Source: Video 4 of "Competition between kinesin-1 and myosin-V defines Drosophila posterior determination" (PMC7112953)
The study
The authors alter microtubules and motor proteins in fly oocytes, genetically and with light, and examine where Staufen goes. Staufen is an RNA-binding protein used as a proxy for oskar mRNA.

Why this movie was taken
It is a local optogenetic test in a live, dissected oocyte (late stage 8 according to the text), kept in the dark beforehand. The germline expresses LifeAct-HA-SsrA, which labels the actin cortex, and Klp10A-GFP-SspB, a microtubule-depolymerizing kinesin-13. Blue light (488 nm) makes SsrA and SspB bind, to bring Klp10A to actin. The white box marks the illuminated area (15 x 15 µm in the methods), placed on the lateral cortex. The single grey panel is taken to be RFP-Staufen (561 nm, confocal); Klp10A and microtubules are not shown. Per the methods, rounds of blue-light stimulation (15 scans at 1 per second) alternate with RFP imaging. The clock runs from 0 to about 10 min 35 s over 29 frames. Scale bar 10 µm.

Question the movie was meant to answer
Does the RFP-Staufen signal change inside or outside the box during local light stimulation, and if so, how and when?

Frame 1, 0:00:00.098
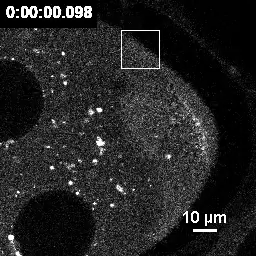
The oocyte is sorting an RNA cargo to its posterior pole, and this frame gives the starting distribution. Nurse cells, with large nuclei that exclude RFP-Staufen, supply the oocyte, which fills the rounded posterior end. The follicle cells around it look dark because they lie outside the germline that expresses the probe.

From other work, dynein brings oskar RNA into the oocyte, and kinesin-1 then moves oskar/Staufen particles along a weakly biased microtubule network. Microtubule minus ends are concentrated at the anterior and lateral cortex, so kinesin tends to carry cargo away from there, while actin and myosin-V help retain it at the posterior. The experiment asks whether removing microtubules at one lateral patch, by recruiting Klp10A to actin, lets Staufen collect there.

At this point posterior enrichment has begun but is incomplete. Staufen forms a patchy, grainy band just inside the posterior edge, with diffuse signal through the ooplasm, as expected for late stage 8. Bright particles, probably RNP clusters, dot the nurse cells, some of them next to nuclei. Inside the box, the lateral cytoplasm holds only diffuse signal with no distinct cortical layer, so any later cortical accumulation there can be judged against this baseline.

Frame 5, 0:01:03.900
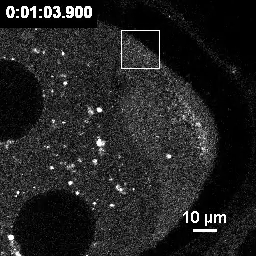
The stimulated patch of lateral ooplasm is probably beginning to gain RFP-Staufen, after about a minute that the clock gaps suggest includes roughly three stimulation rounds. Its signal is about a tenth higher than in the first three images, while the unlit ooplasm has dimmed slightly, so the rise is small but larger than the scatter between images. It is diffuse; no continuous layer lines the cortex.

A short lag is plausible. SsrA and SspB should bind within seconds, but the recruited Klp10A must then shorten microtubules before kinesin-1 transport out of this patch falls and RNPs linger, perhaps captured by actin and myosin-V. Neither Klp10A nor microtubules are visible here, so none of these steps can be confirmed.

Outside the box, the posterior crescent persists while its grains rearrange, as expected if particles keep moving within or through the focal plane. The largest nurse cell clusters stay almost in place, arguing against wholesale tissue movement or a general collapse of Staufen localization.

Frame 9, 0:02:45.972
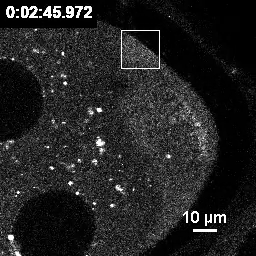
The stimulated patch keeps gaining RFP-Staufen signal, so the local response is now clear. The boxed cytoplasm has brightened step by step over all four images and is about a quarter brighter than at the start, while the unlit lateral ooplasm beside it has dimmed slightly. The gain fills the boxed cytoplasm rather than forming a thin cortical layer, though the periphery has caught up with the interior and some grains now lie along the oocyte edge.

If microtubules are being lost, kinesin-1 would have fewer tracks for carrying RNPs out of the patch. In oocytes treated with a microtubule drug, fast directed Staufen movement stops and particles only jiggle (PMC2585615), so particles drifting or carried in could be trapped here even without binding the cortex. The gain is limited to the lit area, so blue light altering the probe's fluorescence, or a red signal from Klp10A-GFP, remains possible.

The posterior crescent persists with shifting grains and has dimmed only about as much as the unlit ooplasm, so the local rise does not come with obvious loss of the posterior pool. The large nurse cell clusters stay put.

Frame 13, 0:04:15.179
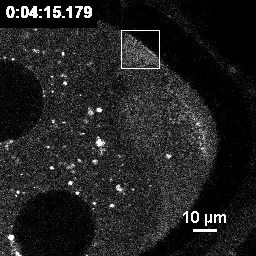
RFP-Staufen is starting to concentrate at the stimulated lateral cortex. The boxed cytoplasm has reached about 40% above its starting level, and signal now also forms a thin, broken line on the oocyte edge, strongest along the posterior half of the illuminated stretch. Bright grains mark this edge at about 3:30, and the line is present at 3:52 and again in the last image. The neighbouring, unlit cortex has no matching line.

This pattern fits the retention idea: myosin-V is thought to hold oskar/Staufen RNPs at the cortex while kinesin-1 removes them along cortical microtubules (PMC13692671), so losing those tracks should tip the balance toward holding. An optical cause is not excluded, because Klp10A-GFP recruited to actin, or a light-induced red form of it, could also line the cortex. Recruitment within seconds fits poorly with a line that appears only after three to four minutes, but gradual photoconversion could be slow.

The posterior crescent persists, dimming no more than the rest of the unlit ooplasm, so the lateral gain has not visibly drained it.

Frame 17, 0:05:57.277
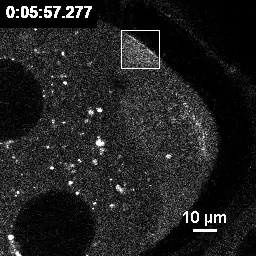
The stimulated cortex is building up its RFP-Staufen signal, so I treat the local enrichment as a sustained response. The line is present in every image and brightens gradually, mostly over the posterior half of the lit edge at first, until by the last image it follows nearly the whole lit edge. The unlit cortex on either side still has no comparable line. The boxed cytoplasm rises too, to about half again its starting level.

Gradual growth under repeated light fits progressive loss of cortical microtubules: kinesin-1 would clear fewer RNPs, and actin with myosin-V would probably trap them as they arrive. However, the line is thin and fairly smooth, whereas the posterior Staufen band is broad, grainy and set slightly inside the edge. That shape could mean tight anchoring, but also suits Klp10A-GFP bound to LifeAct. The gain in the cytoplasm tapers over several micrometres where the patch meets unlit ooplasm, so the brighter material appears to mix slowly across the border; slow RNPs would do this, and so could slowly moving, light-altered protein.

The posterior band persists, its grains rearranging, and dims only in step with the unlit ooplasm.

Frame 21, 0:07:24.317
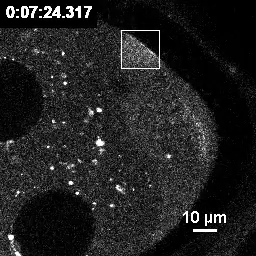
The stimulated lateral cortex is holding its RFP-Staufen enrichment, and its growth has slowed. Through four more images the line stays along the lit edge, strongest over its posterior half, a little brighter on average than in the preceding minute and a half but changing little from one image to the next. No matching line forms on the unlit cortex to either side.

A slowing local pool would fit RNPs arriving only slightly faster than they leave, with kinesin-1 clearance probably reduced by loss of cortical microtubules. The boxed cytoplasm is also slightly brighter, nearly 60% above its start. Its gain is not a flat-topped block: it is highest toward the cortex, falls toward the inner border and tapers over roughly 4 µm into the unlit ooplasm, as expected if slowly moving material accumulates in the patch and exchanges with its surroundings. On the anterior side the gain stops more abruptly, probably because the patch there meets the oocyte's own boundary with the nurse cells. The shape does not show whether the material is Staufen or light-altered protein.

The posterior band persists, its grains shifting; its slight dimming matches that of the unlit ooplasm.

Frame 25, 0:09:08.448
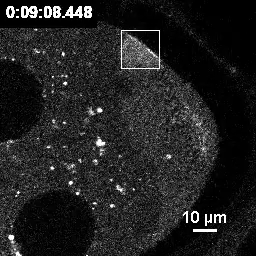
The stimulated cortex keeps concentrating RFP-Staufen, slowly and without a distinct new step. The line is already stronger in the first of these images than in the preceding minute and stays so through small fluctuations, including after the longer 38 s gap before the last image. It is clearest over its posterior half, fades at the box border, and the unlit cortex beyond has no equivalent.

The boxed cytoplasm rises a few percent more, to about two-thirds above its start, so edge and interior are still gaining together, with the edge gaining more. A uniform light-induced fluorescence change would not by itself sharpen the edge. Continued loss of cortical microtubules would: kinesin-1 would remove fewer RNPs, while actin and myosin-V probably hold those reaching the cortex. Klp10A-GFP accumulating on LifeAct could still produce such a thin line if its signal enters this channel.

The posterior band persists with shifting grains. It has dimmed gradually, but so has the unlit ooplasm, which points to bleaching or a general loss rather than a specific drain of the posterior pool; any lateral gain probably draws on the general ooplasmic pool.

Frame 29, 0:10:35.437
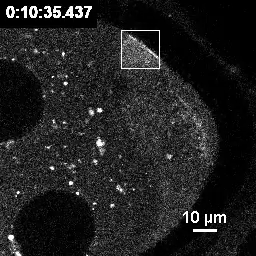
The stimulated cortex keeps its RFP-Staufen enrichment to the end and may still be gaining, while the boxed cytoplasm has levelled off at roughly 60-70% above its start. The line shows no clear weakening across these four images. In the last it is a narrow, nearly continuous layer along the posterior half of the lit edge, more broken toward the anterior. The adjoining unlit cortex still has no such layer.

Over the movie, a diffuse local rise came first, from about 1 min, and a cortical line followed from about 3.5-4 min. This order fits Klp10A progressively stripping microtubules, so that RNPs lose directed movement in the patch, kinesin-1 clears fewer of them from the cortex, and actin with myosin-V probably holds them. The gain tapers over about 4 µm into unlit ooplasm rather than ending at the box, as slow exchange would predict. Klp10A-GFP on LifeAct could still contribute to the line; the same light on oocytes lacking RFP-Staufen would test this.

The posterior band persists, its grains shifting. It is about a fifth dimmer than at the start, as is the unlit ooplasm, so local stimulation has not selectively drained or relocated the main pool within 10.5 min.

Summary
The oocyte concentrates Staufen, its proxy for oskar mRNA, at the posterior pole. From other work, kinesin-1 carries the RNPs along a weakly biased microtubule network (PMC2585615) and removes them from the cortex, while myosin-V holds them on actin (PMC13692671). Recruiting Klp10A to lateral actin should remove local tracks and reduce this clearance.

At 0:00 a grainy band of RFP-Staufen lies just inside the posterior edge, and the lateral ooplasm in the box has only diffuse signal. The boxed cytoplasm is about a tenth brighter by 1:04, a quarter by 2:46 and half by 5:57, then levels off at roughly 60-70% above its start by 10:35. A broken cortical line appears between about 3:30 and 4:15, follows nearly the whole lit edge by 5:57, and strengthens slowly to the end, strongest toward the posterior.

Outside the box, the posterior band and the unlit ooplasm both dim by about a fifth, and nurse cell clusters barely move. Local loss of microtubules with trapping and cortical capture is a plausible cause, but neither Klp10A nor microtubules are shown.

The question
Yes, inside the box. The signal rises diffusely from about 1 min, and from about 3.5-4 min it also concentrates at the lit cortex. The unlit lateral cortex gains no comparable line. The posterior band persists; its dimming matches that of the unlit ooplasm, so it gives no evidence of a specific drain.

The movie answers clearly where and when the signal changes, but not by itself whether Staufen moved. GFP can turn red under blue light in fly cells (PMC4575167), and Klp10A-GFP on LifeAct could line the cortex. Companion movies weaken this explanation. With the same light settings, a red microtubule marker fell by about a third inside the box (Video 2) instead of rising, which also supports local microtubule loss. After 30 min of dark the patch was back near baseline and could be induced again (Video 5). None of these is a no-RFP control.

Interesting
1. The cytoplasmic gain does not end at the box border: it tapers over about 4 µm into the unlit ooplasm. In Video 6, a patch left in the dark lost only about a fifth of its signal in 10 min while spreading, and a box in mid-ooplasm brightened as well. So the material moves slowly, and the diffuse gain does not need the cortex; RNPs stalled where microtubules are lost could explain both. Photoconverting Staufen itself, beside a no-RFP control, would test this. Confidence: high in the pattern, moderate in the cause.

2. The cortical line is strongest along the posterior half of the lit edge. Cortical microtubules become sparser toward the posterior by stage 9 (PMC13692671), so clearance may fail there first, although this stretch is short; uneven Klp10A recruitment or focus could also explain it. Moving the box along the axis while imaging GFP and microtubules would test this. Confidence: moderate in the pattern.

3. The induced line hugs the edge, whereas the posterior band is broad and slightly internal. Most posterior RNPs may not yet be tightly anchored at this stage, or the line may be partly GFP. FRAP of both pools, myosin-V disruption and oskar RNA imaging would help. Confidence: high in the difference, low in the explanation.

